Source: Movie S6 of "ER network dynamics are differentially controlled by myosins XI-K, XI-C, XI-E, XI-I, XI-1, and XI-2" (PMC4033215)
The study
The authors transiently express motor-less tail domains of several class XI myosins in tobacco leaf epidermal cells, as presumed dominant-negative inhibitors, and test what each does to the ER network.

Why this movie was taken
It is the XI-E tail example (label "XIE"). The cell coexpresses the ER marker GFP-HDEL (green) and mRFP-tagged XI-E tail; the mRFP is not shown. Outermost cortical ER of a leaf pavement cell, confocal. Four panels: Original, Tubules, Cisternae, Punctae. Magenta is not a fluorescent marker: it is the computed map of elements persisting more than 23 s (cisternae over 0.3 µm², punctae under 0.3 µm²), shown alone on black in the first frame and over the green ER in the last. Recordings were 50 frames per 80 s (about 1.6 s apart); no clock is printed, and the file has extra frames, so playback timing is unsure. Scale bar 10 µm.

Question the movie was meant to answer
How does the ER network move and change shape in a cell expressing the XI-E tail, and which parts stay in place?

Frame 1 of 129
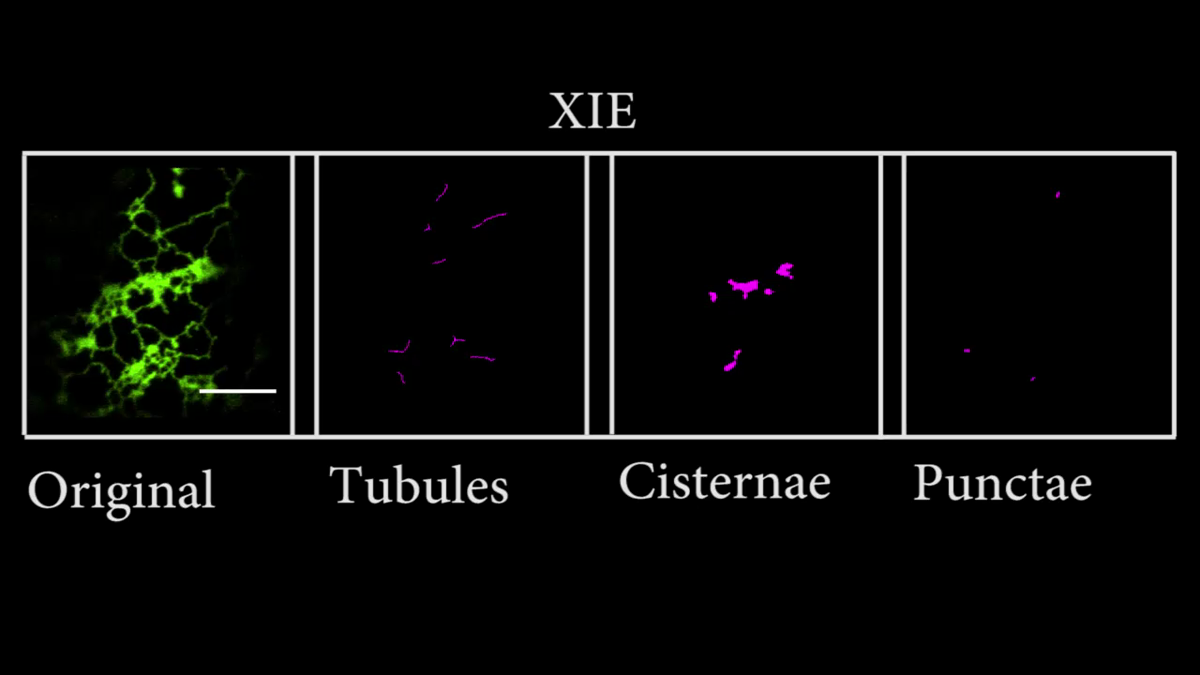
The cortical ER of this leaf pavement cell is a continuous membrane network pressed into the thin cytoplasm beneath the plasma membrane, and GFP-HDEL, retained in its lumen, reveals its form. In plant cells generally, class XI myosins moving along actin drive much of the extension, sliding and streaming of the ER, while some sites stay put, probably where ER is tethered to the plasma membrane. A motor-less XI-E tail may occupy cargo sites or pair with native myosin and so block its work. The movie tests whether the ER then slows, changes its balance of tubules and sheets, or holds more elements in place.

At the start the network is intact and mixed. Slender tubules meet at three-way junctions and enclose polygons several micrometres wide, while a dense band of flattened or closely meshed ER crosses the middle, with another dense patch below it. The band may follow an actin bundle, but actin is unlabelled.

The persistency maps summarise the recording rather than this instant: only short tubule segments, a few cisternae, mostly within the dense ER, and three punctae lasted over 23 s. Most of the tubular network therefore probably remodels despite the tail, which the coming frames must show.

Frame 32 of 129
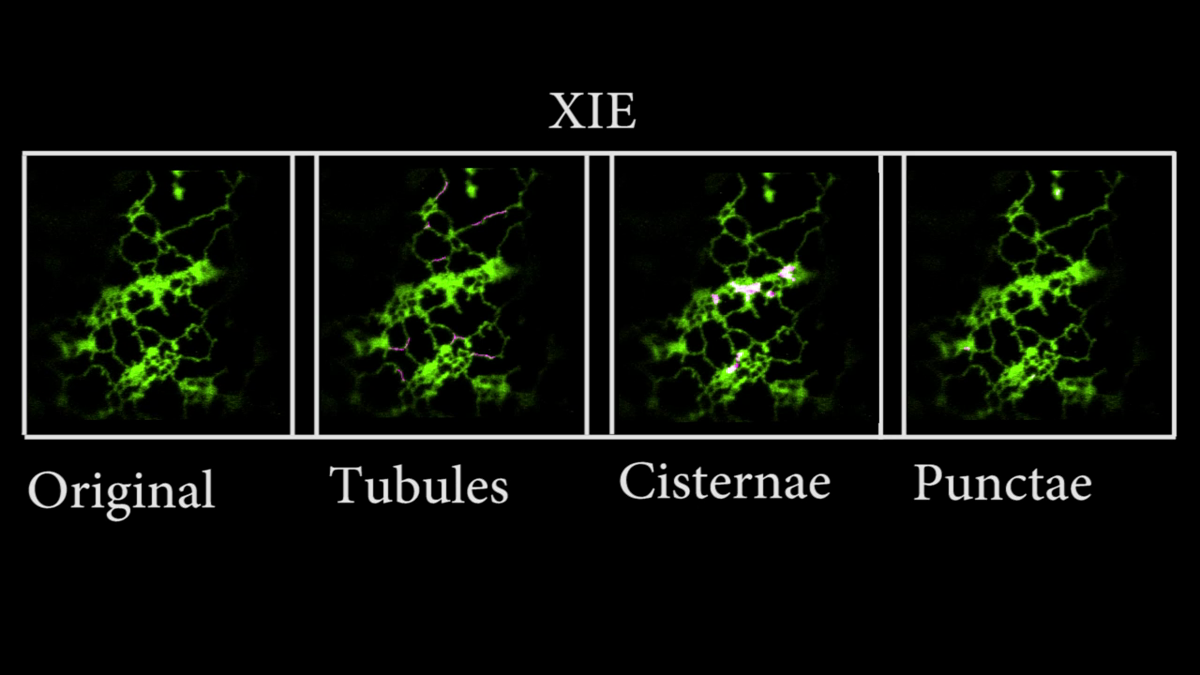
The cortical ER has not moved in this interval: every tubule, mesh and dense patch here is the one shown at the start, because the opening simply holds a single recorded image. The stillness is therefore not arrested ER, and it says nothing yet about the XI-E tail.

What is new is that the persistency maps now lie over the network. The lasting cisternae all fall inside dense ER, four along the middle band and one in the lower patch. Dense ER therefore contains sites that stay occupied, perhaps because membrane there is anchored to the plasma membrane or cytoskeleton, although membrane could also exchange through an occupied site. The lasting tubules are short stretches of polygon sides, one to three micrometres long, plus part of the long upper tubule. The three punctae lie inside brighter ER, one of them in the isolated body near the top, so they are spots on larger membrane.

A short, free-ended tubule about 2 µm long projects from the band into the polygon below; a single view cannot tell growth from retraction. Whether the XI-E tail slows remodelling needs a control cell.

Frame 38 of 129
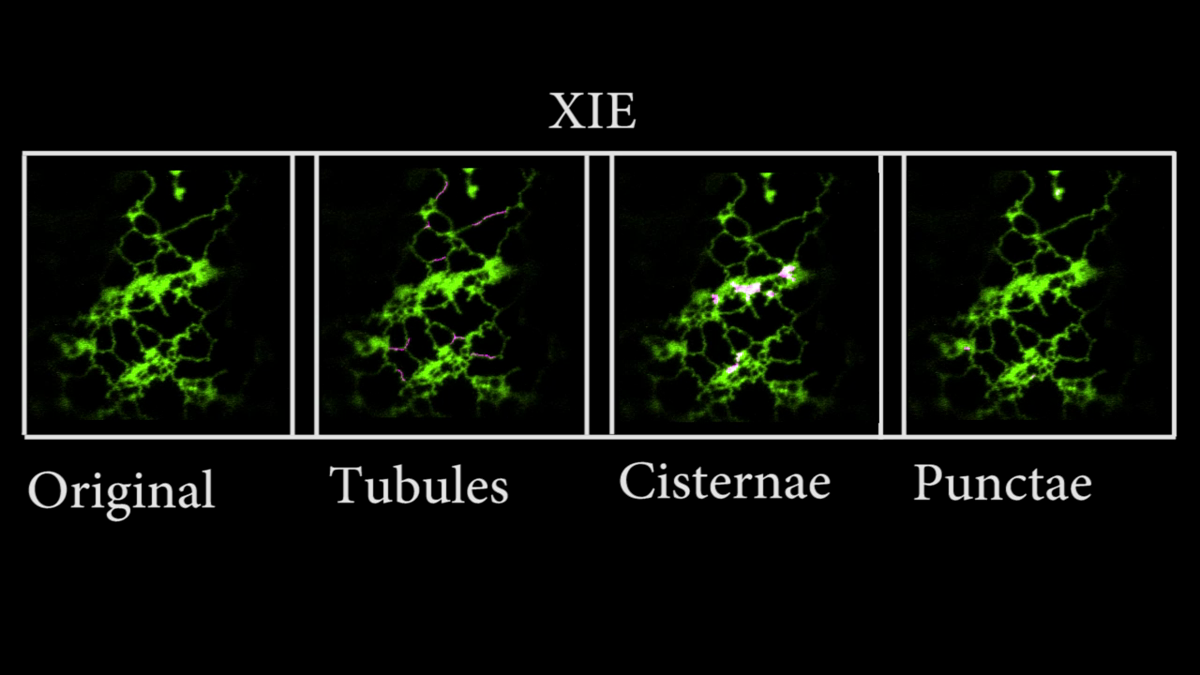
The ER starts to move membrane along one of its connections while its larger framework holds. At the upper edge of the lower dense patch, a compact swelling rounds up, climbs to the foot of the tubule that rises from the patch, and then smears out along that tubule, which becomes thicker as the swelling disappears from the patch. This takes three recorded images, about 5 s. Because the thickening begins where the swelling was and lies farther out each time, membrane and luminal content have probably flowed or been drawn outward together. Residual myosin pulling on actin or a difference in membrane tension could do this; GFP-HDEL cannot separate them.

The small meshes beside it rearrange, and the mapped lasting cisterna lies close by in the same patch, so stable and mobile ER sit side by side and density alone does not fix the membrane in place. The free-ended tubule below the middle band keeps nearly the same length and direction. The long tubules and the main junctions also stay put, consistent with anchoring, though 5 s is short.

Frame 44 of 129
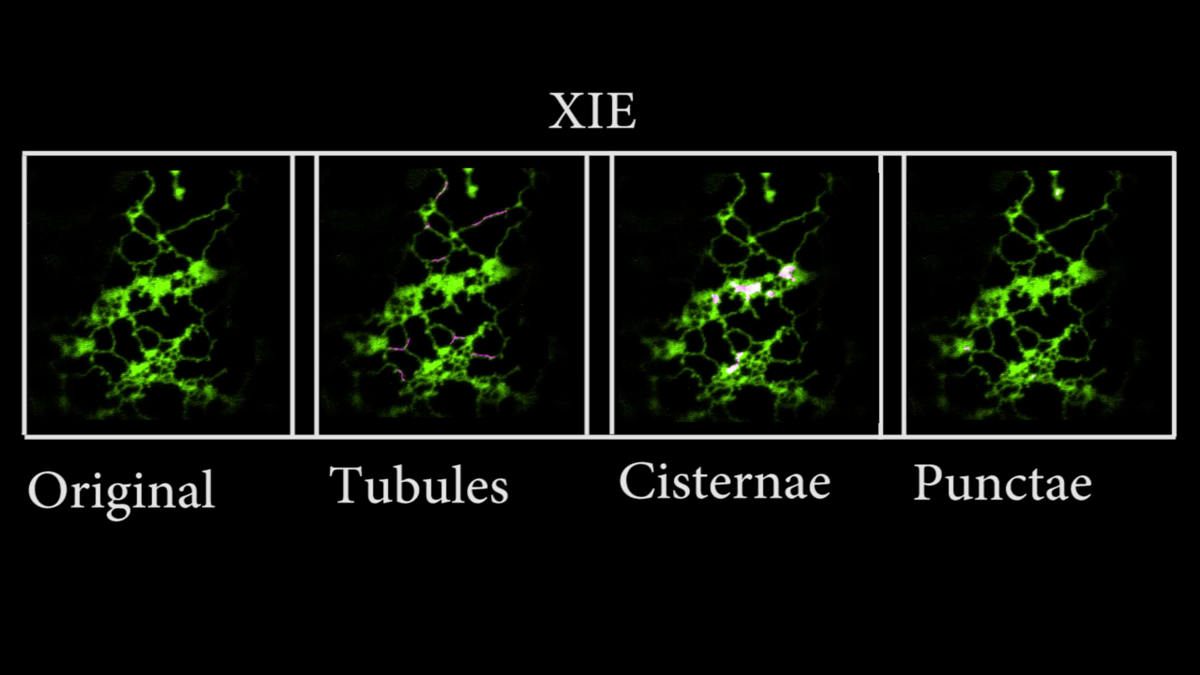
The ER carries the swelling from the lower patch farther out along the rising tubule, the clearest movement of this interval. Its leading part jumps about 1.5 µm in some 3 s, roughly 0.5 µm/s, then slows, while a second bright part stays behind at the tubule's foot. So fast a start suggests active pulling, probably residual myosin on actin, though released membrane tension could also drive it.

The lower patch meanwhile becomes a finer lattice beside its mapped cisterna, with more and smaller rings. Small sheets are probably opening into closely packed tubules, or tubules are sliding apart. In other work, curvature-forming reticulons favour tubules over sheets.

The middle band changes less. The meshes at its outer end, opposite its brightest mapped cisterna, were open beforehand and only shift, and the large mesh and the small ones between the two largest mapped cisternae persist. These cisternae stay filled as membrane elsewhere reshapes, which supports local anchoring. The long upper tubule and its junction hold too, and the free-ended tubule neither extends nor retracts. Directed movement on one tubule thus occurs with the XI-E tail expressed, without long-range streaming.

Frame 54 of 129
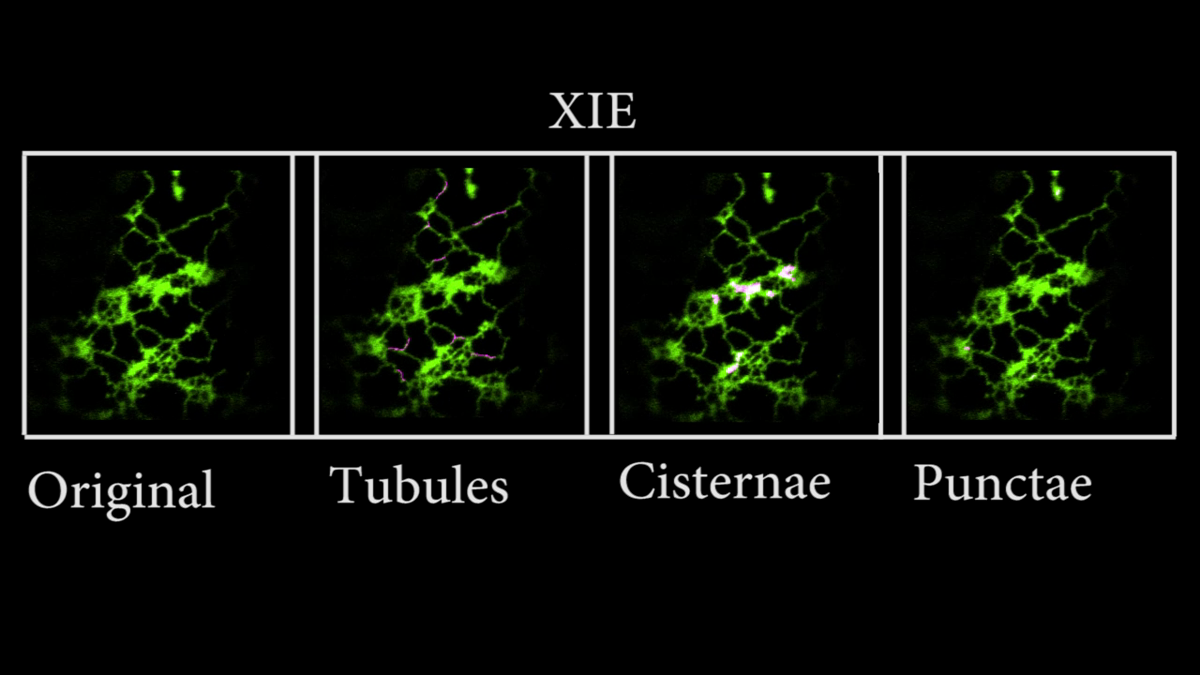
The ER widens one mesh of the fine lattice at the outer end of the middle band. Near the lattice's outer edge, one mesh enlarges and darkens beside a thick strip of membrane on the inner side, and the hazy extension at the side of the lower patch resolves into small rings. Tubules have probably slid apart or small sheets perforated. The whole field keeps about the same sharpness, so a general focus change is unlikely, though dense ER coming locally into focus could contribute.

The two largest mapped cisternae stay filled beside this. The one at the band's end dims slightly in places but shows no hole, so its sheet remains continuous at this resolution.

On the tubule rising from the lower patch, the travelling membrane continues outward, now much more slowly, at about 0.1 µm/s, and gathers into one swelling near the tubule's upper end while the stretch behind it thins. The stretch has gained signal since the start, so lumen and membrane have been delivered into it, not merely rearranged there. The long tubules and main junctions stay near their places, with no obvious streaming.

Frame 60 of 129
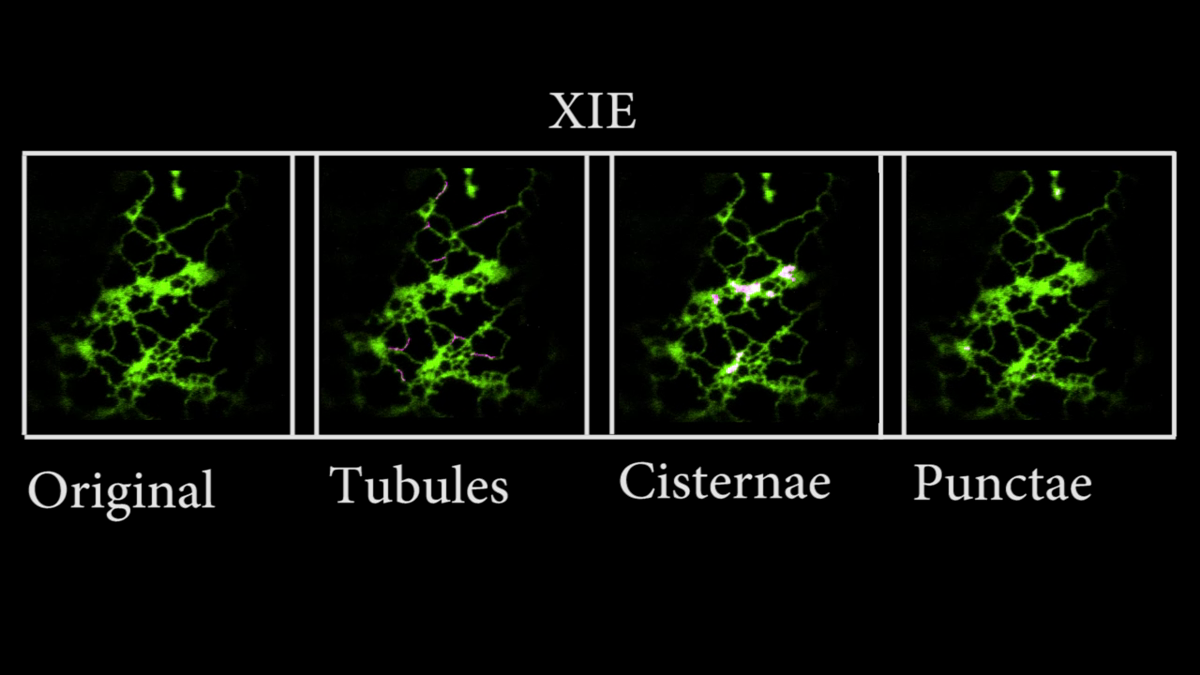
The ER keeps its opened lattice at the outer end of the middle band: the widened outer mesh remains the largest and darkest of the group, smaller meshes sit beside it, and the hazy membrane along its upper side is unchanged in kind. This lattice has therefore lasted several seconds rather than closing again, and the small meshes farther along the band, between the two largest mapped cisternae, also persist.

The swelling on the tubule rising from the lower patch changes form without turning back. It loosens from a small ring into a beaded stretch whose brightest part lies a little nearer the upper end, as the thin link toward the tubule descending from the band becomes clearer. Membrane and lumen have probably spread along connected tubules at a junction, through tension or residual motor pulling; a new fusion is not established.

The mapped cisternal sites and free-ended tubule stay put, and the small ring just below the upper junction stays open. Most of the network thus rests for about 5 s while one tubule's content is redistributed.

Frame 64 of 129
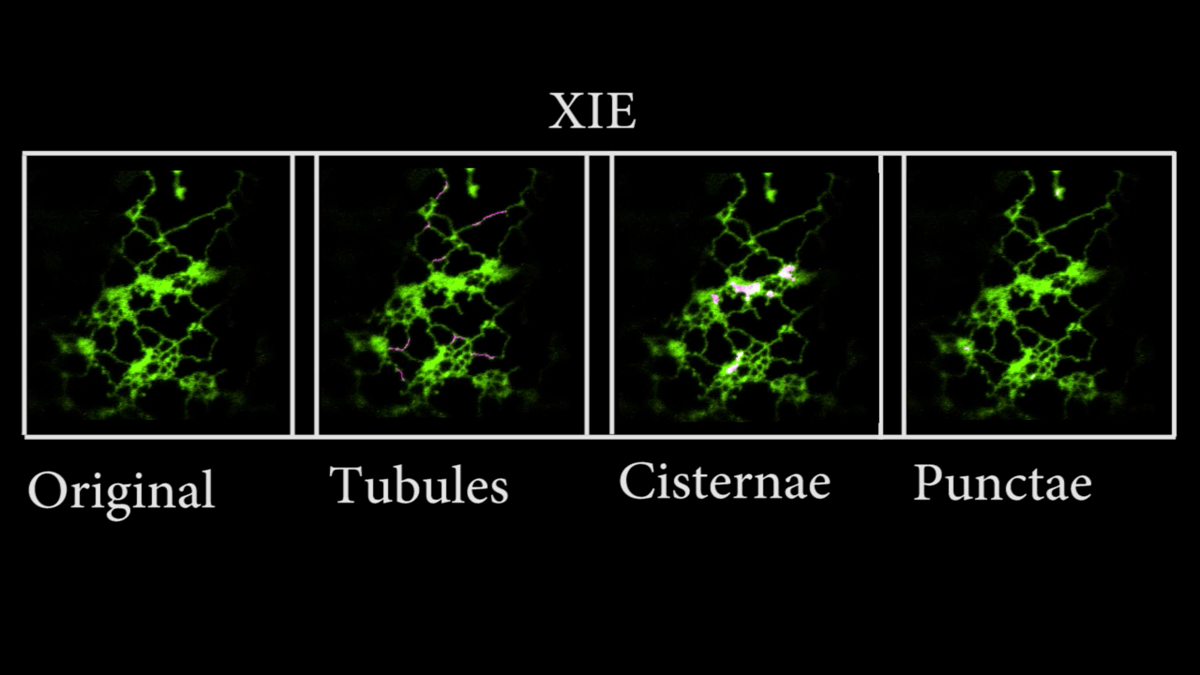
The ER closes one of its smallest meshes. Just below the upper junction, a ring of about 0.6 µm² flattens to a slit within some 3 s, its two sides coming together along a short bead. Tubules probably slid along each other until the ring zipped shut, an elementary step by which the network loses a polygon. The other outlines nearby stay sharp, so focus is an unlikely cause.

The lower dense patch also loosens its connection to the mesh beside it: the thick, bright bridge between them narrows to a faint thread, while both keep their meshes. Membrane along the bridge probably retracted or was drawn into the neighbouring ER; breakage is not shown.

The swelling on the tubule rising from the lower patch reaches the tubule's upper junction, about 5 µm along its course, as a small looped cluster, and the segment behind becomes slimmer. Its travel has been outward throughout, so the junction acts as a place where the membrane pauses.

The lattice at the outer end of the band and the gaps between its largest mapped cisternae hardly change, and the free-ended tubule stays in place.

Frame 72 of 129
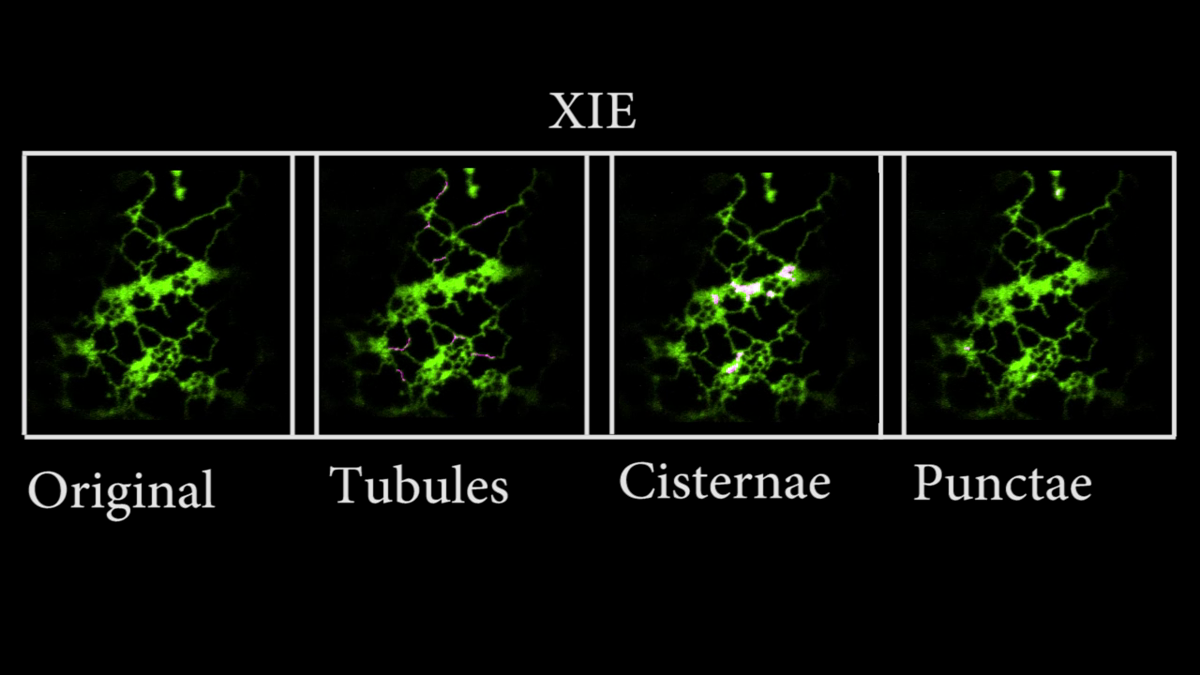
The ER's lower dense patch continues to turn into lattice on its outer side. The straight tubule crossing its upper side and the elongated meshes beside it give way to smaller, rounder rings. Tubules are probably sliding and forming new junctions, though fusion itself is not resolved. The mapped cisterna next to them dims in its lower part for one image and then fills again, so it is not lastingly perforated.

At the outer end of the middle band, the large outer mesh persists, but the thick strip of membrane along its inner side breaks into two masses, and the upper one merges with thickening membrane along the band's upper edge. Sheet membrane is probably being shifted toward the band rather than lost. Between the two largest mapped cisternae the meshes keep their arrangement.

The bridge from the lower patch to the mesh beyond it proves to be intact: it is now a single thin tubule, so the membrane was drawn out of it without parting. The cluster on the rising tubule stretches into a narrow loop but stays near its junction. The small ring below the upper junction finishes closing. The long tubules and free-ended tubule hold.

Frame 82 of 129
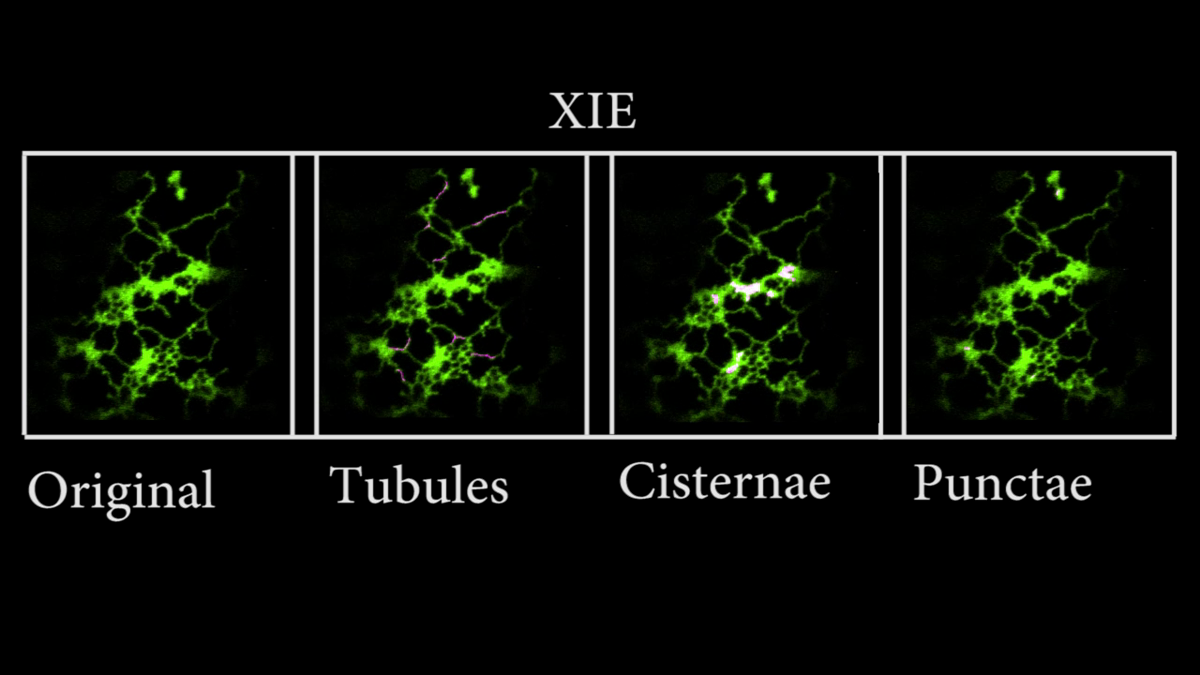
The ER moves membrane off the rising tubule and into sheets elsewhere. The mapped cisterna in the lower patch becomes a little more uniform and solid, while the mesh beside it stays open as a chain of small rings. Tubules at its edge have probably merged with it or pulled together, though it was never far from filled, and dense ER moving into focus could add to it. At the inner edge of the lattice in the middle band, the small mapped cisterna also fills in; the lattice itself, with its large outer mesh, stays open.

On the tubule rising from the patch, most of the delivered membrane has gone: the strand slims to a few bright beads, and the loop at its upper junction opens into a small triangular mesh. The beads are local swellings of lumen and cannot be equated with cargo.

The free-ended tubule lengthens slightly because its base retreats up the band while its tip keeps the same place, which hints that the tip is held. The isolated body near the top gains membrane in its upper part, probably from beyond the field, and its lower part does not move. No membrane streams along the band.

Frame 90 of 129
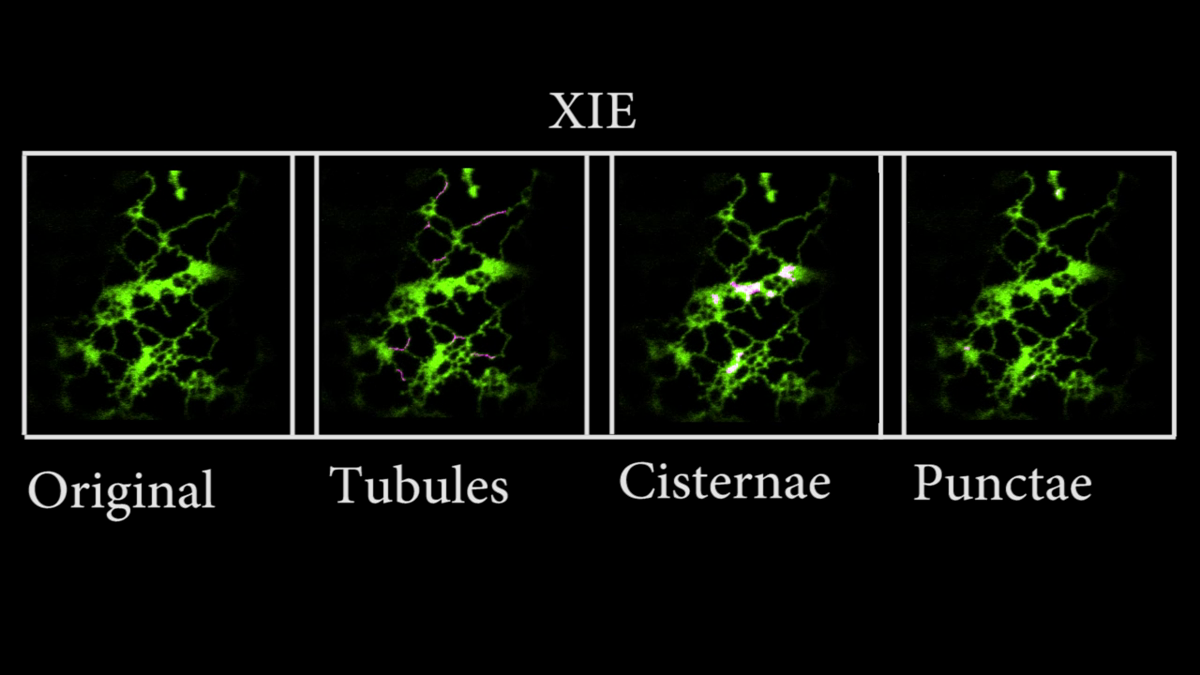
The ER draws tubules together at the upper junction and apart at the next one. At the upper junction, the last slit of the small ring is gone, the junction lengthens, and the polygon above it is squeezed into a narrow, slanting gap between two nearly parallel tubules. At the rising tubule's upper junction, the small triangular mesh extends upward, so that the tubule descending from the band becomes two strands side by side. Tubules are probably sliding along one another in both places, zipping where tension draws them together and unzipping where it pulls their junction along.

The lattice at the outer end of the middle band keeps its large outer mesh and smaller inner ones. The central mapped cisterna dims slightly along its edge late in the interval without a hole, so the sheet stays continuous. In the lower patch, the dark mesh below the cisterna lengthens while the cisterna stays filled.

The isolated body near the top loses some of the membrane it had gained in its upper part. The long tubules keep their places and the free-ended tubule keeps its tip. The network therefore changes by sliding of junctions over about a micrometre, without streaming.

